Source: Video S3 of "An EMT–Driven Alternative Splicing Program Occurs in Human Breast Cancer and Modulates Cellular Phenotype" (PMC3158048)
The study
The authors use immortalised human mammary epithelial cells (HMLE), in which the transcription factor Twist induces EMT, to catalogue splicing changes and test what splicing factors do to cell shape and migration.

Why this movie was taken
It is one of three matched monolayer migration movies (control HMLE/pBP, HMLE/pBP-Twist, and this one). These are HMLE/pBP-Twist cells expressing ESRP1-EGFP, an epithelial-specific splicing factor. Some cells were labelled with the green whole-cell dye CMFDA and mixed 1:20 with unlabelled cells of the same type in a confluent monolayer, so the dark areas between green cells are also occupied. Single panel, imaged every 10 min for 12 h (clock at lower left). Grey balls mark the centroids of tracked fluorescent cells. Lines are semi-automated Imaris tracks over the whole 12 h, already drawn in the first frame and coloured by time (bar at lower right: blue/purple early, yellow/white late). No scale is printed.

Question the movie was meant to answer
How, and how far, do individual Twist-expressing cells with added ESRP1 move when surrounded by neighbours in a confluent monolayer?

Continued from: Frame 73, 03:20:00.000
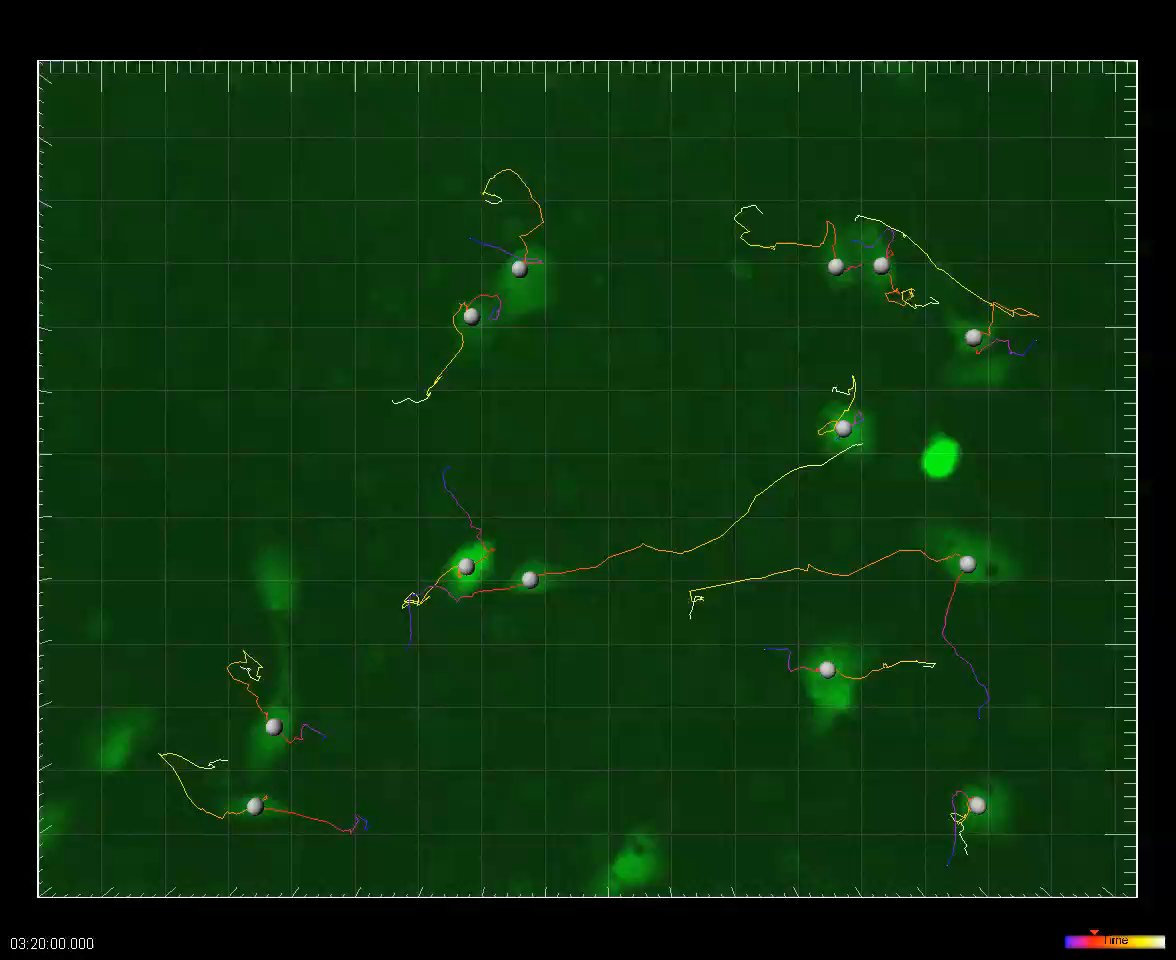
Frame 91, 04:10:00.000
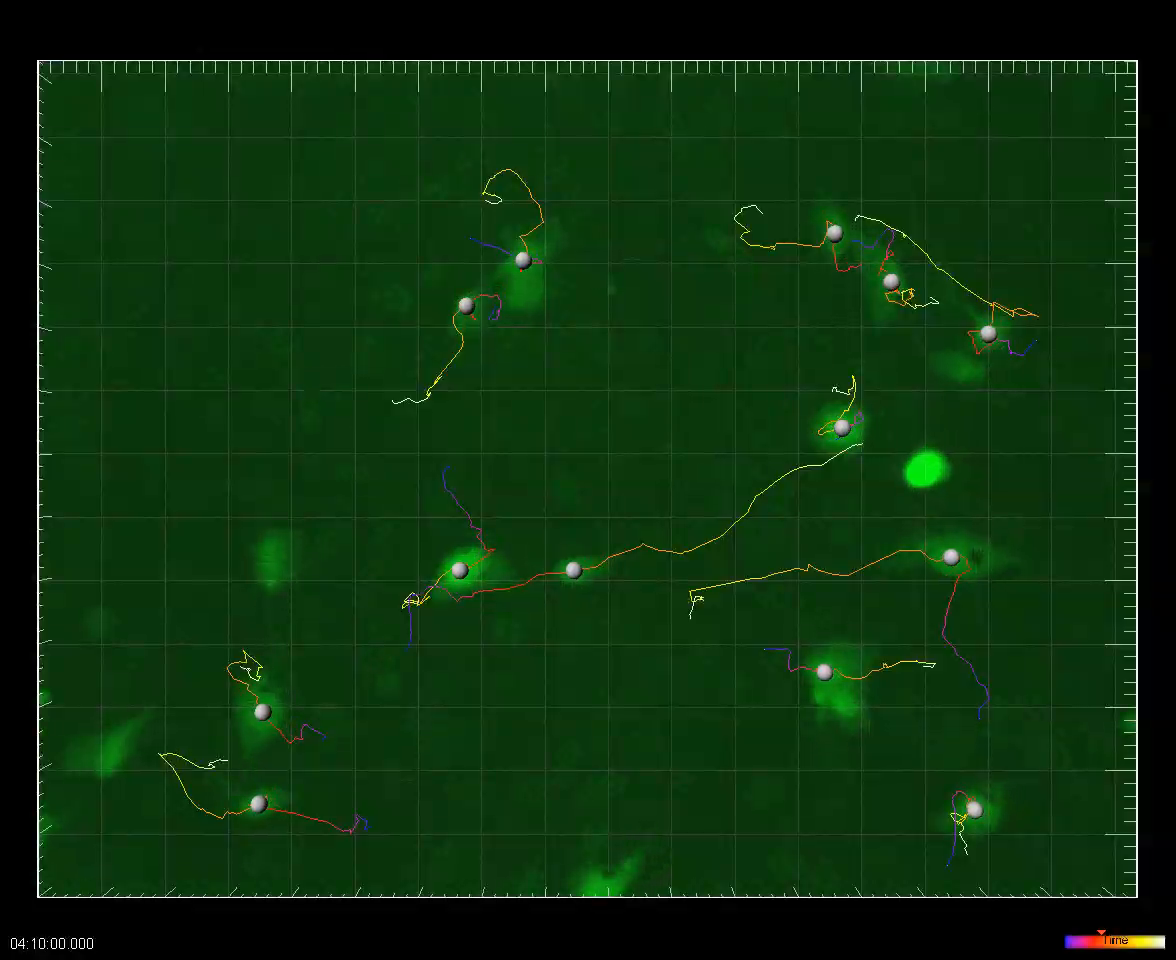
The monolayer has entered a slower phase in which most cells re-aim rather than travel, with one clear exception. The small cell on the longest track keeps a steady pace, covering about a body length in 50 min, so its front-rear polarity now seems stable; the triangular cell barely moves, spreading as it backs off. The cell at right has turned through about 90° and lengthens along its new heading.

The lower-left strand disappears as the untracked cell shortens and the tracked one moves toward it. A retracted tether or failed protrusion fits better than a lasting junction. The lowest tracked cell stalls.

At upper right, the paired centroids part again in opposite directions. The former spindle cell reverses around 03:40 and leaves its dim neighbour, further supporting overlapping cells rather than division. Two untracked cells, at lower left and the bottom edge, advance with tapered rears, probably still adherent there.

Neighbouring cells still choose separate headings, so ESRP1 has not imposed sheet-like movement here.

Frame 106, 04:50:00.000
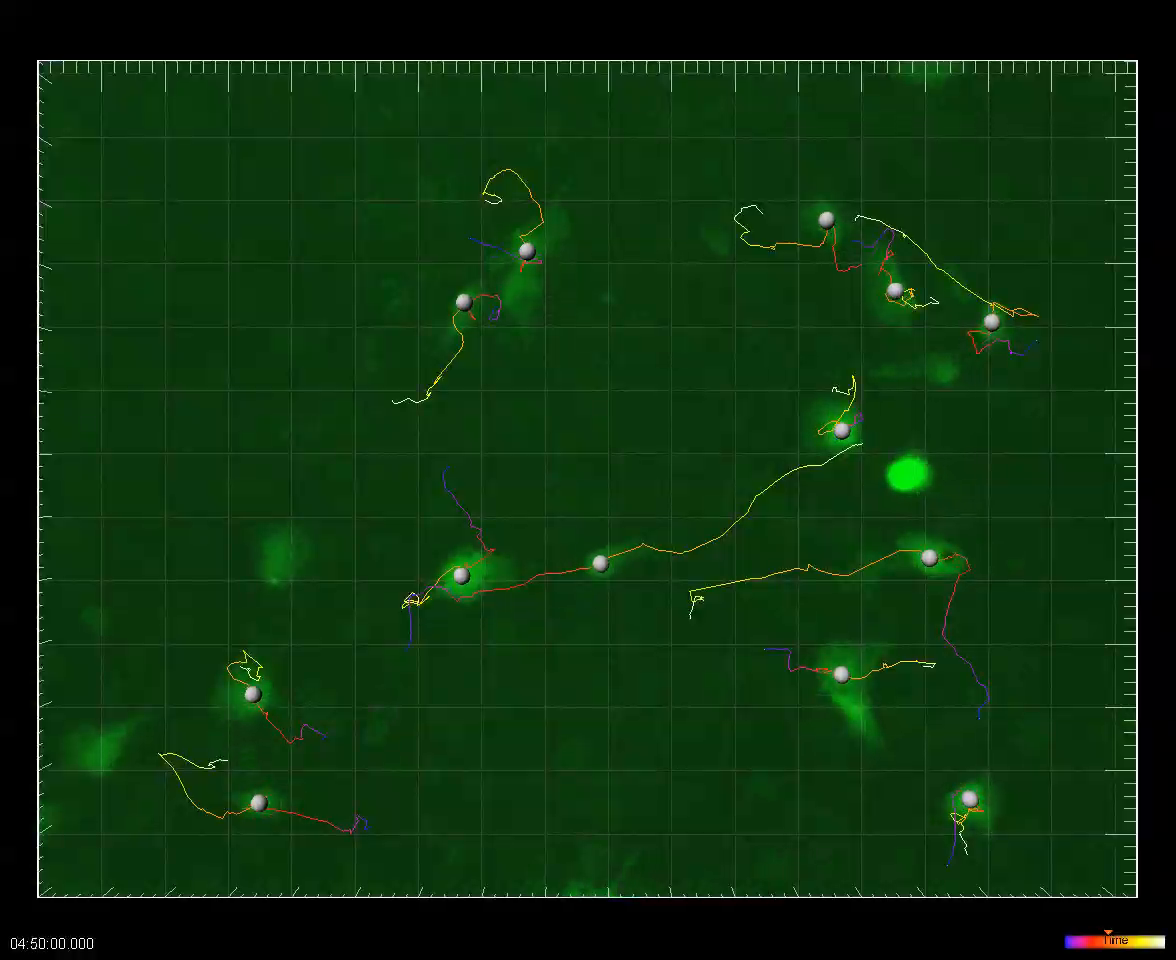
The cell at right breaks out of the slow phase by letting go of its rear. It barely moves until 04:30 while its tapered end stays stretched behind it; by 04:40 that end has been drawn in, and the body moves faster along its new heading. Rear adhesion was therefore probably limiting, with myosin II contraction pulling it free.

The very bright cell above drifts the same way without a visible protrusion, so local coupling or passive carriage is possible. However, the tapered cell below edges the opposite way, and the small cell on the longest track keeps advancing toward them, which argues against sheet-wide flow. Beneath the tapered cell, a brighter elongated body stretches into a point away from that cell's path. It keeps its own brightness and long axis, so it is probably the overlapping neighbour sliding out rather than a trailing tail.

At upper right, the former spindle cell's dim neighbour compacts and extends a thin process in its direction of travel, as the paired centroids keep separating. The triangular cell and the lowest lower-left tracked cell remain stalled. Added ESRP1 has not abolished individual protrusion or rear release.

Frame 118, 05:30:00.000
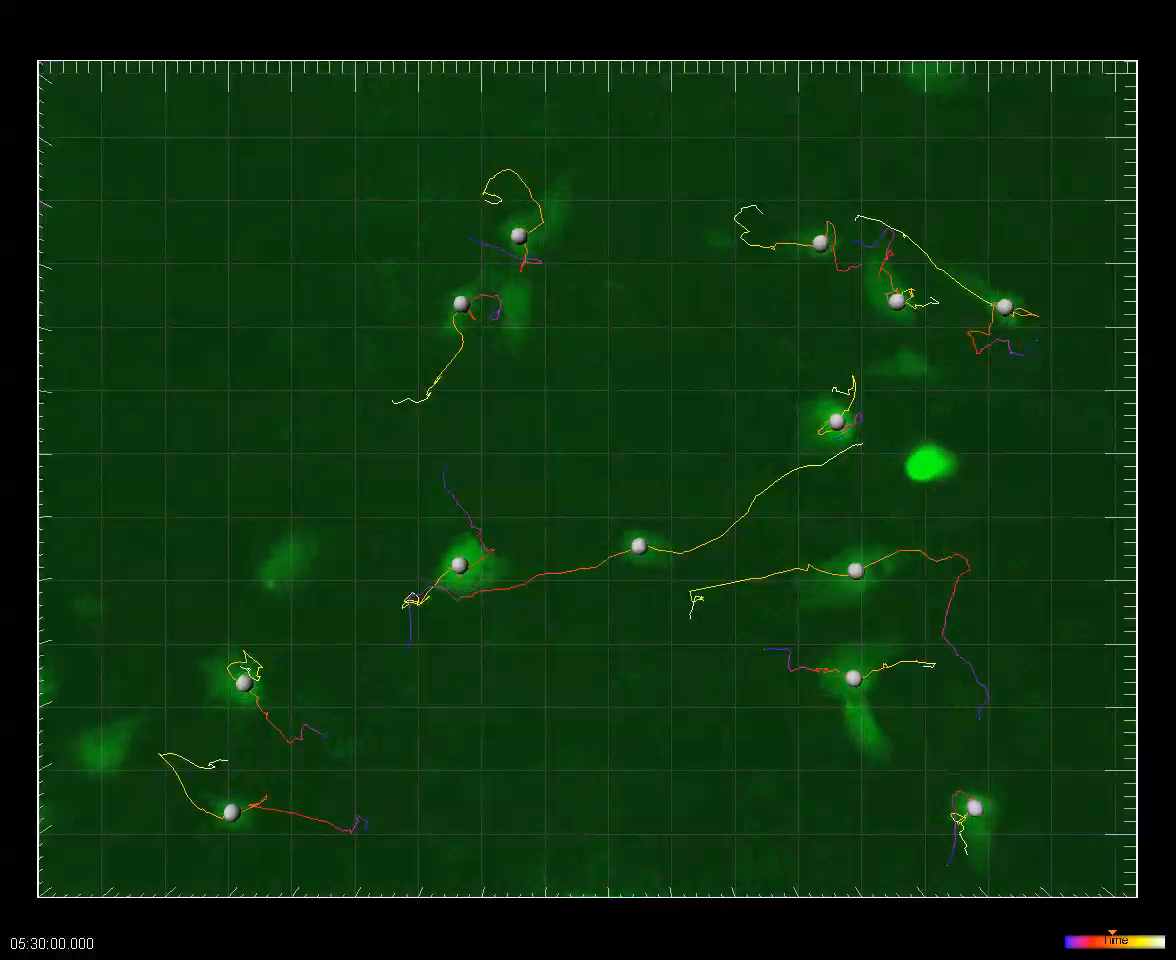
The cell at right makes the interval's clearest crawling step: it builds its front first, then moves its body. A broad, dim sheet, probably a thin lamella pushed out by Arp2/3-driven actin, spreads along its heading by 05:10 and enlarges by 05:20 while the body advances slowly. By 05:30 the body has surged into it, about half a cell length in 10 min, as expected if new front adhesions give myosin II something to pull against. The small cell on the longest track steps the same way slightly earlier: a dim front spreads ahead of its body by 05:10, the body moves into it by 05:20, and the cell then slows. The former spindle cell's dim neighbour likewise moves its body along its thin process, confirming that process as a leading extension.

The very bright cell now reverses away from the cell at right and bulges forward, weakening passive carriage. At lower right, the elongated body under the tapered cell lengthens and draws further out without prior rounding, strengthening the overlapping-neighbour reading. The lowest lower-left tracked cell resumes crawling; the triangular cell barely shifts. Crawling remains individual and intermittent with ESRP1 added.

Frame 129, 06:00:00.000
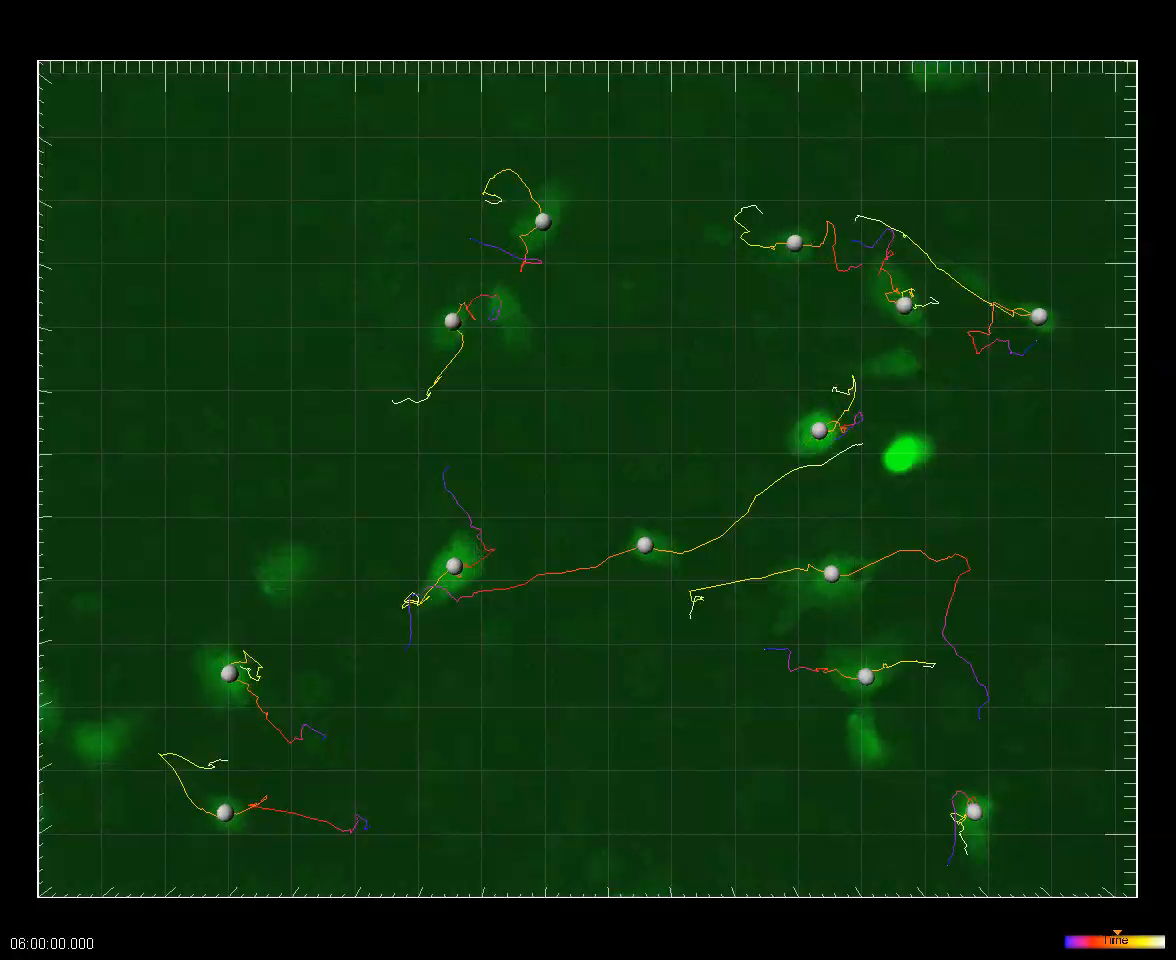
Motility shifts between cells again: the earlier steady runner pauses while others step forward. The small cell on the longest track barely moves throughout, although its drawn path continues, so its persistence can be interrupted. No labelled cell touches it, but unlabelled neighbours could be blocking it, or its front may be losing traction. The cell just above the dividing pair does the opposite, shifting toward its dim extension mostly in the last 10 min, probably when myosin II contraction overcomes rear adhesion.

The cell at right slows after its surge and grows a dim process off to the side of its path, possibly a second front competing for Rac activity. The very bright cell reverses once more, mainly after 05:50, leaving its bulge at the rear, so that bulge was not a lasting front. Several nearby cells also drift that way, so local coupling is possible, but the tapered cell and the former spindle cell head oppositely. Below the tapered cell, the elongated neighbour compacts and a gap opens, confirming separate cells.

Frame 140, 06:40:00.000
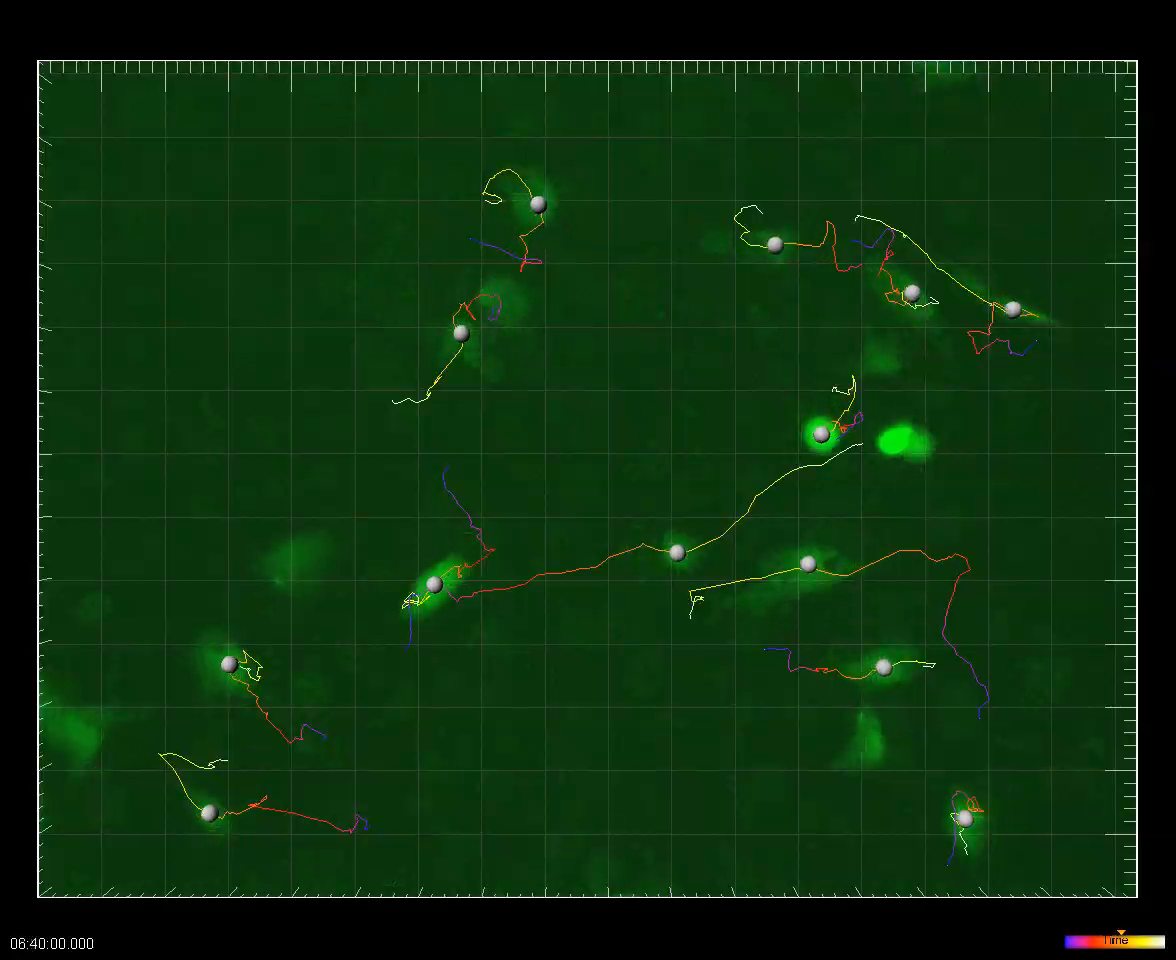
The tracked cell beside the very bright one has probably entered mitotic rounding. It is broad at 06:00, then by 06:20 draws into a compact, brighter sphere that barely moves through 06:40, as expected when cortical actomyosin tension rises and substrate adhesions are dismantled. It has not divided, so transient detachment remains possible.

Elsewhere, stalled cells repolarise. The small cell on the longest track resumes its earlier heading, covering about half a body length, so its pause did not erase its polarity. The triangular cell stretches into a spindle and crawls along its new long axis. The former spindle cell reverses, and by 06:30 a thin tail trails behind it, probably where rear adhesions release slowly.

The cell at right lengthens forward while its body slows after 06:20. Its side process has merged into this broad leading extension, so my suggestion of a competing front now looks less likely. With ESRP1 added, cells still stop, reverse and restart individually.

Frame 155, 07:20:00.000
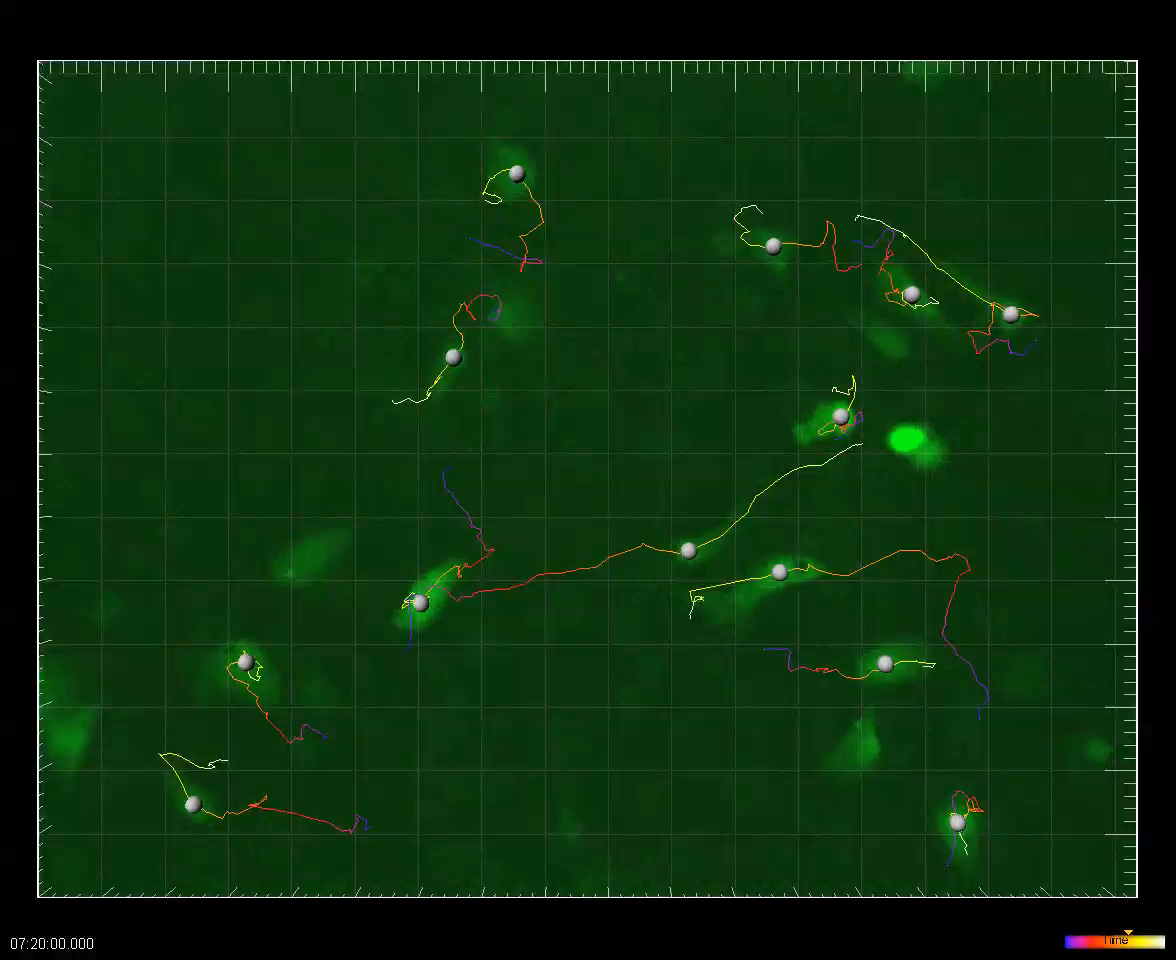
The rounded cell beside the very bright one has probably divided, supporting mitotic rounding over detachment. It is still a sphere at 06:50; by 07:00 a second lobe lies against it, and by 07:20 the pair has dimmed and elongated, as expected if daughters are respreading. The boundary between them is indistinct, so one cell respreading is not fully excluded. The track stays with one lobe, so its step partly reflects segregation rather than crawling.

The cell at right hesitates until about 07:00, then moves into the front it had already built, fastest after 07:10, as its trailing part narrows, again suggesting delayed rear release. The tailed cell at upper right draws in its tail with little net travel.

The tracked daughter from the first division crawls away from her sister, and the two lower-left tracked cells head in opposite directions. Neither kinship nor proximity imposes a common heading, even with added ESRP1. The small cell on the longest track slows, picking up slightly at the end.

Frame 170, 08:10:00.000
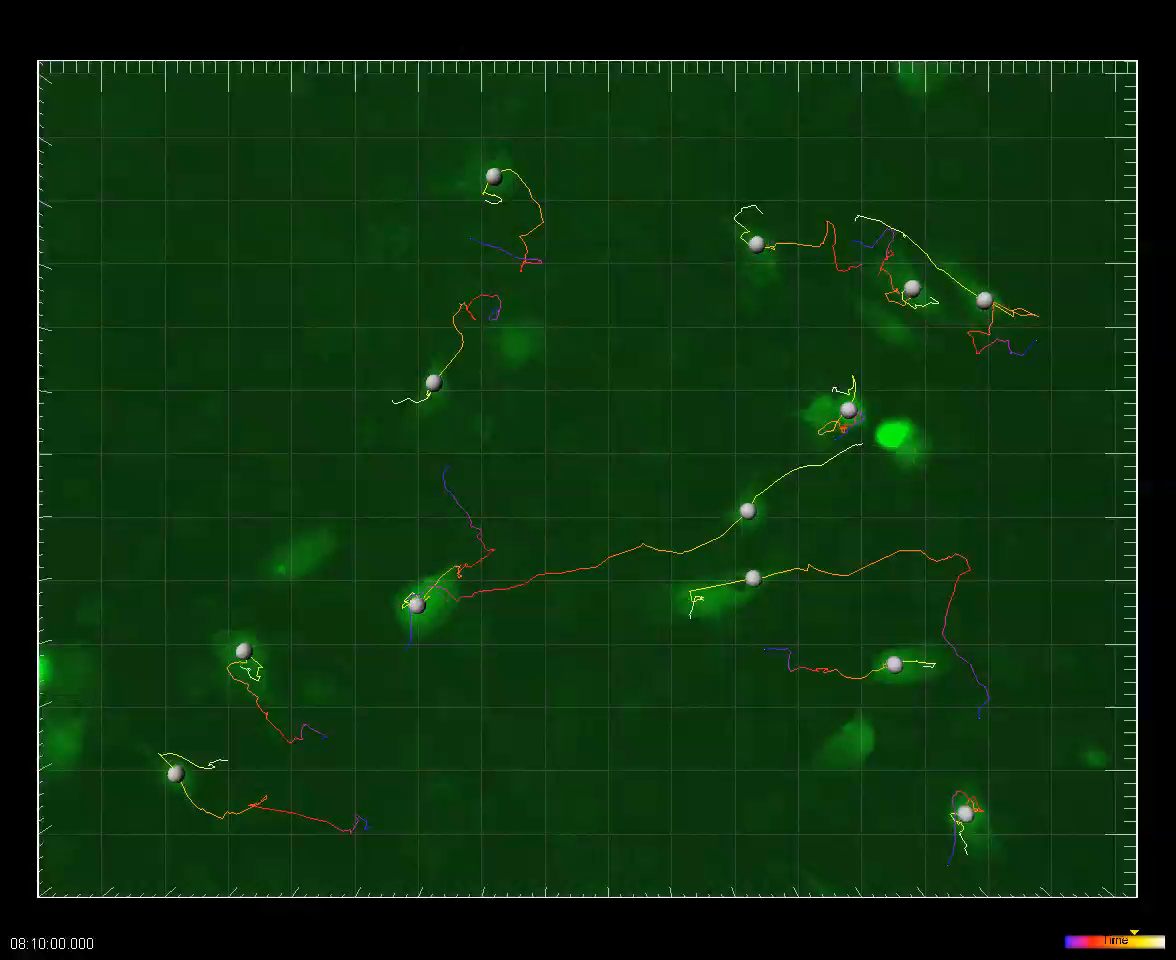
The cell at right completes the step it had begun. Its narrow rear is withdrawn by 07:40 and most of its body now fills the former front, consistent with myosin II contraction after delayed adhesion release. It then compacts with little further travel; its centroid lags at the rear edge, so the track understates this move.

The small cell on the longest track runs the opposite way, veering from that cell and covering over a body length. It holds its top pace until 07:50, then slows steadily almost to a stop by 08:10. Repulsion on contact or steering by unlabelled neighbours could explain the turn, but no contact is visible.

The first division's tracked daughter moves early, then stalls after 07:40. Her sister shifts the same way overall, so their independence is less complete than I suggested. The later pair stays indistinct, briefly growing a taper and withdrawing it. The triangular cell broadens without net travel. With ESRP1 added, individual runs persist but tire quickly.

